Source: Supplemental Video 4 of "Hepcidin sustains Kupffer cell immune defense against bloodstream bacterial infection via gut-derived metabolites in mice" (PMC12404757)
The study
The authors compare mice lacking hepcidin, the main hormone regulating systemic iron (Hamp1-/-), with wild-type (WT) mice, and use intravital confocal microscopy of the liver to study how Kupffer cells, the resident liver macrophages, deal with bacteria in the bloodstream.

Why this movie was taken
It is one of the tests of what happens to bacteria inside Kupffer cells after uptake, here phagosome acidification. Two panels are shown side by side: Hamp1-/- left, WT right. Blue: Kupffer cells (how they were labelled is not given in the main text). Green: pHrodo Green E. coli BioParticles, a pH-sensitive reporter that becomes brighter in acidic surroundings; green over blue may look cyan or white. The printed clock runs from 00:00:00 to 00:25:00, most likely h:min:s, so about 25 min; the format is not stated. No scale bar is visible.

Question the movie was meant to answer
When and where does the pH reporter signal appear relative to the Kupffer cells, and how do the two genotypes compare?

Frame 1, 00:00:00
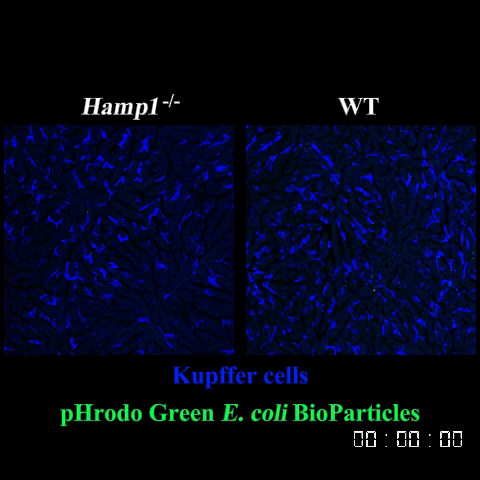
Kupffer cells sit inside the liver sinusoids, where they strip bacteria from slow-flowing blood. In both livers the labelled macrophages are elongated or branched and lie along narrow dark channels, the sinusoids, which run between faintly visible plates of hepatocytes and in places converge, probably on a vein. They are sparser around some of these convergence points, consistent with the periportal bias known from other work. The WT field seems to hold more of them, but one field per genotype cannot establish a difference.

After capture, a macrophage normally encloses a bacterium in a phagosome, which V-ATPase proton pumps and fusion with endosomes and lysosomes acidify, activating degradative enzymes. pHrodo on the killed E. coli particles is dim at blood pH and brightens in acid, so it reports this maturation rather than capture alone. Hepcidin normally degrades the iron exporter ferroportin. Hamp1-/- macrophages therefore tend to lose iron while plasma iron rises, and the test is whether this alters acidification.

At time zero almost no phagosomes report acid: WT shows a few faint specks, several away from labelled cells, and Hamp1-/- barely any. These could be the first particles or autofluorescence. Particles still at neutral pH would be nearly invisible, so the darkness does not show that uptake has not begun.

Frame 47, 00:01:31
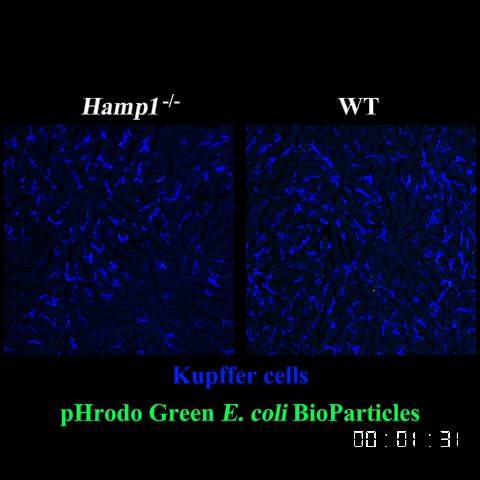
WT Kupffer cells show no acidified cargo yet, whereas a few Hamp1-/- Kupffer cells may be starting. In WT, pHrodo signal does not build up in labelled cells over these 91 seconds. In Hamp1-/-, faint points come up on roughly one labelled macrophage in twenty. The Hamp1-/- Kupffer-cell label also becomes somewhat brighter and sharper in this period, so improving focus may account for part of that gain.

The few WT specks stay in place without steadily brightening or multiplying. Particles carried freely in blood would have moved on, and particles in newly maturing phagosomes should brighten, so autofluorescent deposits already in the tissue now seem more likely, although particles trapped earlier remain possible.

The near silence fits either particles that have not yet arrived in number or particles already bound or engulfed but still near neutral pH. In macrophages studied elsewhere, proton pumps accumulate gradually as the phagosome matures (PMC7829662), so a lag is expected, and these few faint points say nothing yet about genotype. The Kupffer cells themselves keep their positions and branched outlines, as expected of resident macrophages anchored in sinusoids that wait for blood to bring them prey.

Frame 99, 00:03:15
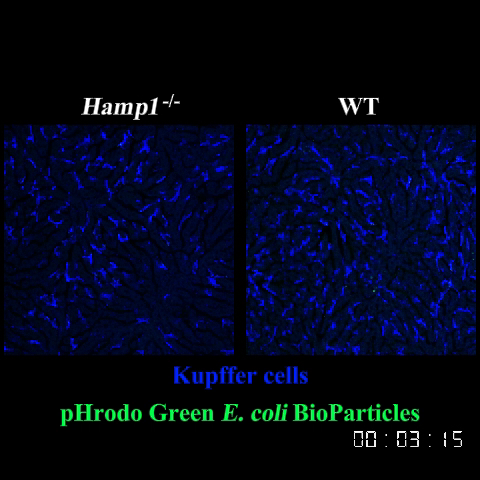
The first Kupffer cells now appear to be acidifying captured particles in both livers. In WT, one elongated macrophage in the upper field strengthens a pHrodo point that was barely present at the start; the gain is clear by about 00:01:51, and the point stays within that cell's outline through 00:03:15. A few other WT cells, including one beside the wide dark vessel, show fainter points. In Hamp1-/-, faint points multiply mainly between 00:01:31 and 00:02:30, until roughly one labelled macrophage in eight holds one, at least as large a share as in WT.

A point that stays in one part of a cell for over a minute suggests cargo held in a single compartment rather than a particle passing in the blood. Probably the earliest phagosomes are beginning to pump in protons, although a bound cluster of particles with residual neutral-pH fluorescence could look similar. The Hamp1-/- field also sharpens until about 00:02:30, so part of its early gain may be focus. Most cells remain dark, so onset differs from cell to cell, perhaps with when each met a particle.

The original WT specks are largely unchanged, which strengthens the autofluorescence reading. With so few and such faint points, neither genotype can be said to lead.

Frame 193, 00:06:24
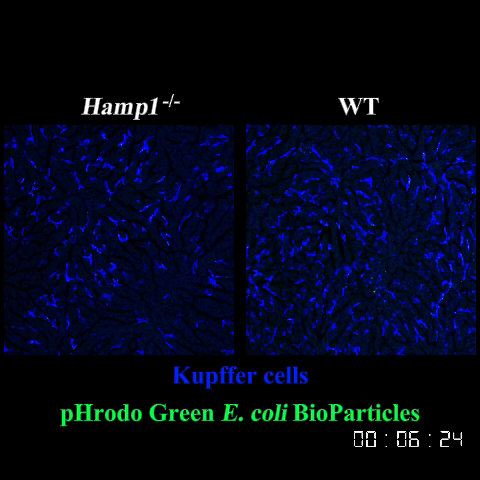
Kupffer cells in both livers are now adding acidified cargo, and the rise has begun in earnest. In WT, the macrophage that responded first more than doubles its signal, which now runs along part of the cell body, while points appear or strengthen in many others, including cells toward the upper and outer edges of the field. In Hamp1-/-, the points also strengthen and roughly double in number, to about a quarter of labelled cells, so hepcidin loss does not abolish the response.

The points stay put within macrophage outlines and build over minutes, which favours phagosomes growing more acidic, probably through continued proton pumping and lysosome fusion. Further particles collecting in the same cell would also brighten it. About 95% of the signal lies on or beside labelled Kupffer cells, with no comparable rise in the surrounding hepatocyte plates, while the old WT specks remain steady.

WT has slightly more points in total, but it also has more labelled cells in view. Per labelled cell, Hamp1-/- is not behind, and unequal particle delivery or uptake could shift either count.

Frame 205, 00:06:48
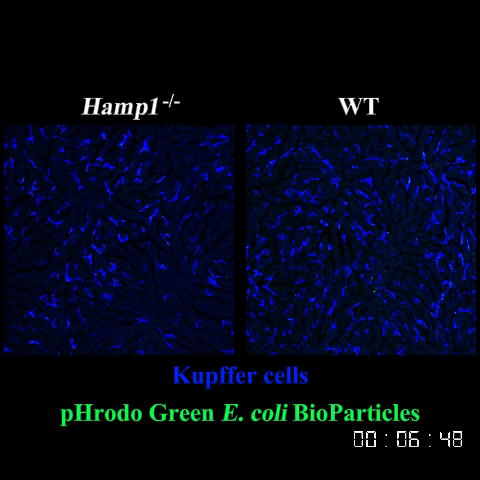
In WT, a branched Kupffer cell near the middle of the field has probably just caught a particle. A pHrodo point appears against the side of this macrophage, mostly just beyond its labelled outline, by 00:06:31, where nothing was visible at 00:06:27, and it stays there at constant brightness through 00:06:48.

This onset, within about four seconds, differs from the slow brightening in the first responding cells. Proton pumping usually acidifies a phagosome over minutes, so sudden acidification is less likely than a particle or clump with some residual neutral-pH fluorescence lodging on the cell from sinusoidal blood. The Kupffer-cell label dims slightly across the WT field at the same moment, so a small shift in focus could have revealed it, but no other point jumps in this way. The point does not yet report acidification; further brightening in place would support it.

Elsewhere, acidification continues at its gradual pace: the pooled signal of both livers creeps up by roughly a seventh in these 24 seconds, although single responding cells show little visible change. One new point adds nothing to the genotype comparison.

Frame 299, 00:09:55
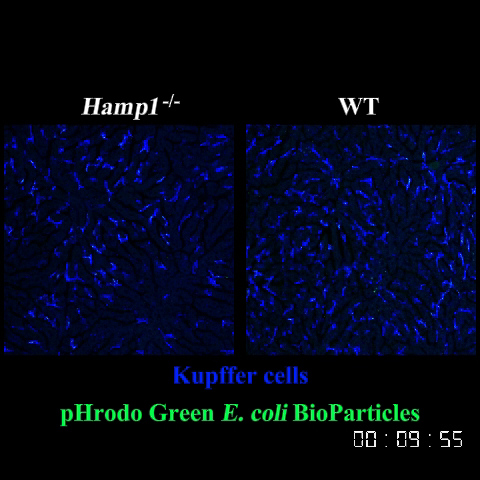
Kupffer cells in both livers are now acidifying cargo in many more places, and the response has become a property of the population rather than of a few early cells. Pooled pHrodo signal at least doubles in each liver over these three minutes. In WT, the first responder holds strong signal along its body, new points build up in macrophages beside the wide vessel and across the lower field, and about two in five labelled cells now respond. Hamp1-/- cells gain just as quickly, especially in the central and lower clusters, with about half responding. Their total is lower because fewer labelled macrophages lie in view, so there is no sign that each cell lags. The gradual rise in fixed spots fits continuing phagosome maturation, probably with further capture adding to it.

The particle that seemed to lodge suddenly against a WT macrophage remains but does not clearly brighten, so it still does not demonstrate acidification.

A diffuse patch in WT parenchyma, scarcely perceptible at first, grows through this interval, is strongest at about 00:09:00 and persists. Its spread, unlike phagosomal points, suggests one or a few hepatocytes, perhaps altered autofluorescence or tissue entering focus; it should not be counted as Kupffer-cell acidification.

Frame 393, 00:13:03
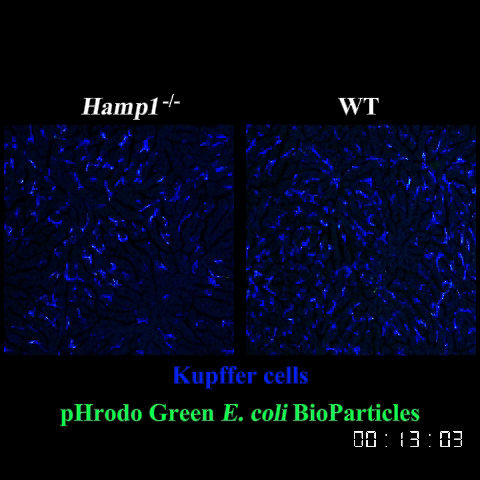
Kupffer cells of both genotypes keep acidifying cargo, mostly by strengthening the pHrodo signal in cells that already held it, with a modest number of new responders. Pooled signal rises by about half in WT and by about two-thirds in Hamp1-/-. In WT, the first responder, the elongated macrophage in the upper field, grows steadily brighter along its length, and cells beside the wide vessel brighten too. Hamp1-/- cells in the central and upper clusters gain several distinct points by 00:13:03.

Brightening at fixed sites over three minutes suggests that phagosomes are still lowering their pH or gathering more particles; the reporter cannot separate the two. Retained signal shows that cargo remains in acidic compartments, but does not establish that it is being degraded.

The Hamp1-/- response continues alongside WT, so nothing here indicates a block in acidification. The original WT specks stay unchanged, so the rise is not a general brightening of the picture, and the diffuse parenchymal patch fades by roughly half or more, unlike the lasting phagosomal points.

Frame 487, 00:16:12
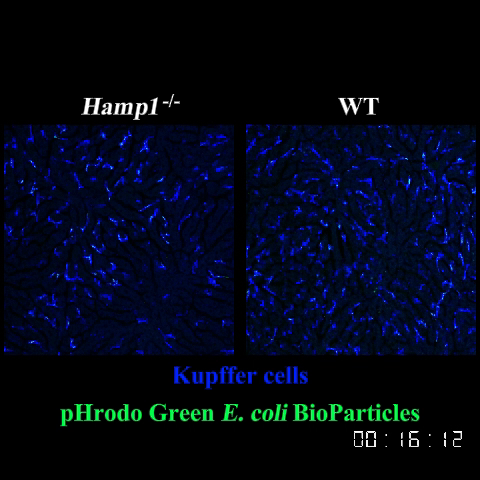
Kupffer cells in both livers are still acidifying cargo at close to the previous pace. Pooled pHrodo signal rises by a little over a quarter in WT and by about two-fifths in Hamp1-/- during these three minutes. In WT, macrophages beside the wide vessel brighten clearly, and points strengthen in many neighbours. The brightest elongated cell in the upper field changes little, but its signal is already near the top of the displayed range, so a further fall in pH there might not show. In Hamp1-/-, points in the central and upper clusters brighten, including one in a small cell near the upper edge.

The share of responding cells also creeps up, to about half in WT and two-thirds in Hamp1-/-, but very few new points come from completely dark places. In other studies, Kupffer cells capture most susceptible blood-borne bacteria within minutes; one pneumococcal strain had a half-clearance time of 1.3 min (PMC12705745). The increase therefore probably owes more to maturation of cargo already inside than to fresh capture, although late arrivals cannot be excluded.

Both genotypes therefore sustain acidification as well as start it. The panels still cannot show whether the pH reached, or the load per cell, is equal.

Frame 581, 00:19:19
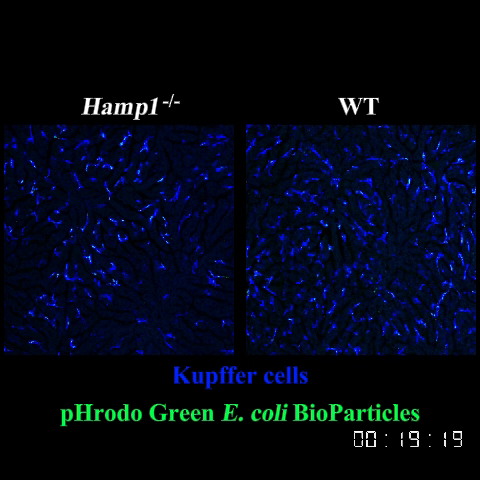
WT Kupffer cells begin to slow their gain in acid signal, while Hamp1-/- cells go on brightening at nearly the earlier pace. Pooled pHrodo rises by about a sixth in WT and about a quarter in Hamp1-/-. In WT, macrophages on one side of the wide vessel still brighten clearly, while the elongated cell in the upper field keeps its strong signal with little further gain. In Hamp1-/-, points in the central and upper clusters become clearer. Few new responders appear in either genotype.

A slowing signal is expected as proton pumping comes into balance with proton leak, which sets the steady acidity of mature phagosomes (PMC7829662). Dwindling particle supply from the blood may contribute, and slight focus changes could too. Neither liver has reached a steady state. The cells that brightened early and those that joined later now coexist with many that remain dark, so uneven capture probably still shapes the pattern.

Neither genotype shows a general loss of signal, so acidity and cargo both seem to be retained. The slightly later slowing in Hamp1-/- remains within what particle delivery or one field per genotype could explain.

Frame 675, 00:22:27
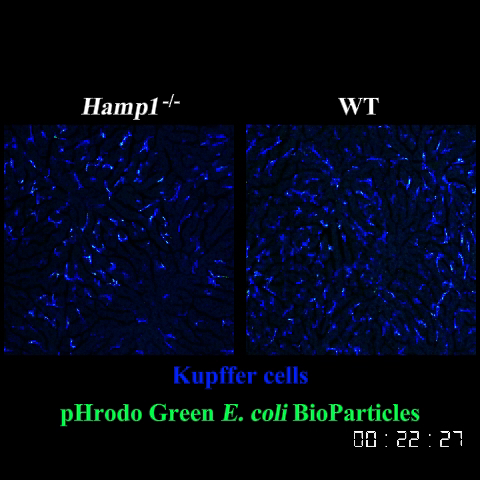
Kupffer cells in both livers keep gaining acid signal, though recruitment of new cells has nearly stopped. Pooled pHrodo rises by about 15% in each liver over these three minutes; the Hamp1-/- gain has now slowed as well. Most of the increase comes from points already present, for example in WT cells flanking the wide vessel, while the brightest elongated WT macrophage stays level near the top of the displayed range. Hamp1-/- cells in the central and upper clusters retain or strengthen most of their points. The old WT specks do not brighten, so the WT rise is not a change in overall image brightness.

Almost no points are lost, which argues against widespread phagosome rupture or collapse of the proton gradient, either of which should dim the reporter as it returned to near-neutral pH. The continued rise probably reflects late phagosomes still maturing, with slow capture possibly adding to it. It does not show whether digestion has occurred, because dye-bearing fragments could stay bright in an acidic lysosome after the particle breaks down.

Hepcidin loss therefore causes no obvious failure to maintain acidity here. Because the particles are killed, the movie cannot test whether altered iron helps live bacteria survive or grow after this step.

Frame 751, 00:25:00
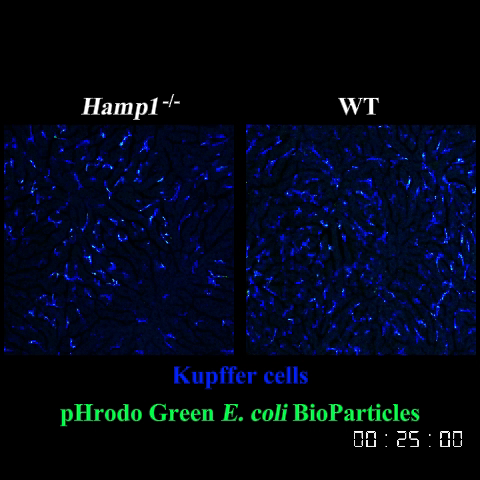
Kupffer cells in both livers end the movie holding acidified cargo, with signal still creeping upward. Over the last two and a half minutes pooled pHrodo gains about another tenth in each liver, with almost no new responders or losses. In WT, the cells flanking the wide vessel brighten a little more, while the elongated macrophage in the upper field keeps its strong signal. In Hamp1-/-, the central and upper clusters also hold or gain slightly.

Over the 25 minutes, faint pHrodo signal emerged within the first few minutes, rose steadily from about 5 minutes, and slowed after about 16 to 20 minutes without reaching a clear plateau; a quarter to a third of the final signal arose after 00:16:12. Nearly all of it sits in fixed points on Kupffer cells, as expected if these macrophages are the main site of particle uptake and acidification. Hepcidin loss leaves this step broadly intact, so a defect in handling live bacteria, if there is one, would have to be sought in capture, in iron available to the bacteria or in killing, none of which this movie measures.

A modest difference in rate or final pH remains possible. Testing it would need signal per cell, corrected for particle load, across several animals. Cells still dark may have caught nothing or hold particles near neutral pH.

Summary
Kupffer cells sit in the liver sinusoids and take particles from passing blood. They normally enclose them in phagosomes, which proton pumps and lysosome fusion acidify. pHrodo brightens in that acid, so it reports maturation better than capture. At 00:00:00 almost no macrophage in either liver carried signal; a few fixed WT specks were probably autofluorescence. Faint points emerged on Hamp1-/- cells between about 00:01 and 00:02:30, partly helped by sharpening focus, and one WT cell clearly strengthened by 00:01:51. From about 00:05 signal rose steadily in both livers. By 00:06:24 roughly a fifth to a quarter of labelled cells held points, and by 00:09:55 two-fifths to a half. The rise then came mainly from cells already responding. It slowed after about 00:16 in WT and 00:19 in Hamp1-/-, but did not stop: a quarter to a third of the final signal arose after 00:16:12, and pooled signal still gained about a tenth in the last two and a half minutes. Almost no points were lost, and the macrophages stayed in place throughout. Fixed, strengthening points fit progressive phagosome acidification, but further particle capture could add to them.

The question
The movie answers this partly. It answers timing and place fairly well: signal emerges within two to three minutes, spreads by 00:09:55, keeps rising to 00:25:00, and lies about 95% or more on or beside labelled Kupffer cells. For genotype, total signal is higher in WT throughout the rise, but WT also has well over a third more labelled macrophage area in view. Per labelled area Hamp1-/- is at least as bright from 00:06:24 to the end, and about three-quarters of its labelled cells respond, against nearly three-fifths in WT. Hepcidin loss therefore causes no obvious block or delay in acidification. Equal rate, final pH or particle load is not shown: there is one field per genotype, display settings are unknown, and no pH-insensitive particle label separates uptake from acidification. In the paper's companion movie of labelled E. coli (Supplemental video 2), WT signal nears its maximum within about four minutes, which suggests that the slower pHrodo rise here is mostly maturation; dose and particle type may differ. That movie also shows much less E. coli signal in Hamp1-/-, and a smaller share of it on Kupffer cells, so capture of live bacteria may differ even though acidification does not.

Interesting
1. Neighbouring Kupffer cells differ: some hold several bright points while others stay dark to 00:25:00. Uneven blood flow, receptor levels or maturation could explain this. I am confident of the pattern but not of its cause. Particles carrying both pH-sensitive and pH-insensitive dyes, with flow imaging, would separate these.

2. In Hamp1-/-, one or two pHrodo points at the right-hand cell group, visible from 00:06:24 to 00:25:00, show little Kupffer-cell label. They lie in line with a thin labelled process that itself holds points, so a weakly labelled macrophage extension is most likely; uptake by an endothelial cell or neutrophil is possible. Confidence is moderate to low; co-staining for each cell type with z-stacks would test it.

3. A diffuse patch in WT parenchyma grows from about 00:06:30, is strongest near 00:09:00 and is gone by about 00:18. It could be a transient change in hepatocyte autofluorescence, perhaps metabolic or from injury, or tissue moving through focus. Confidence in its cause is low; particle-free controls, z-stacks and a cell-death dye would help.

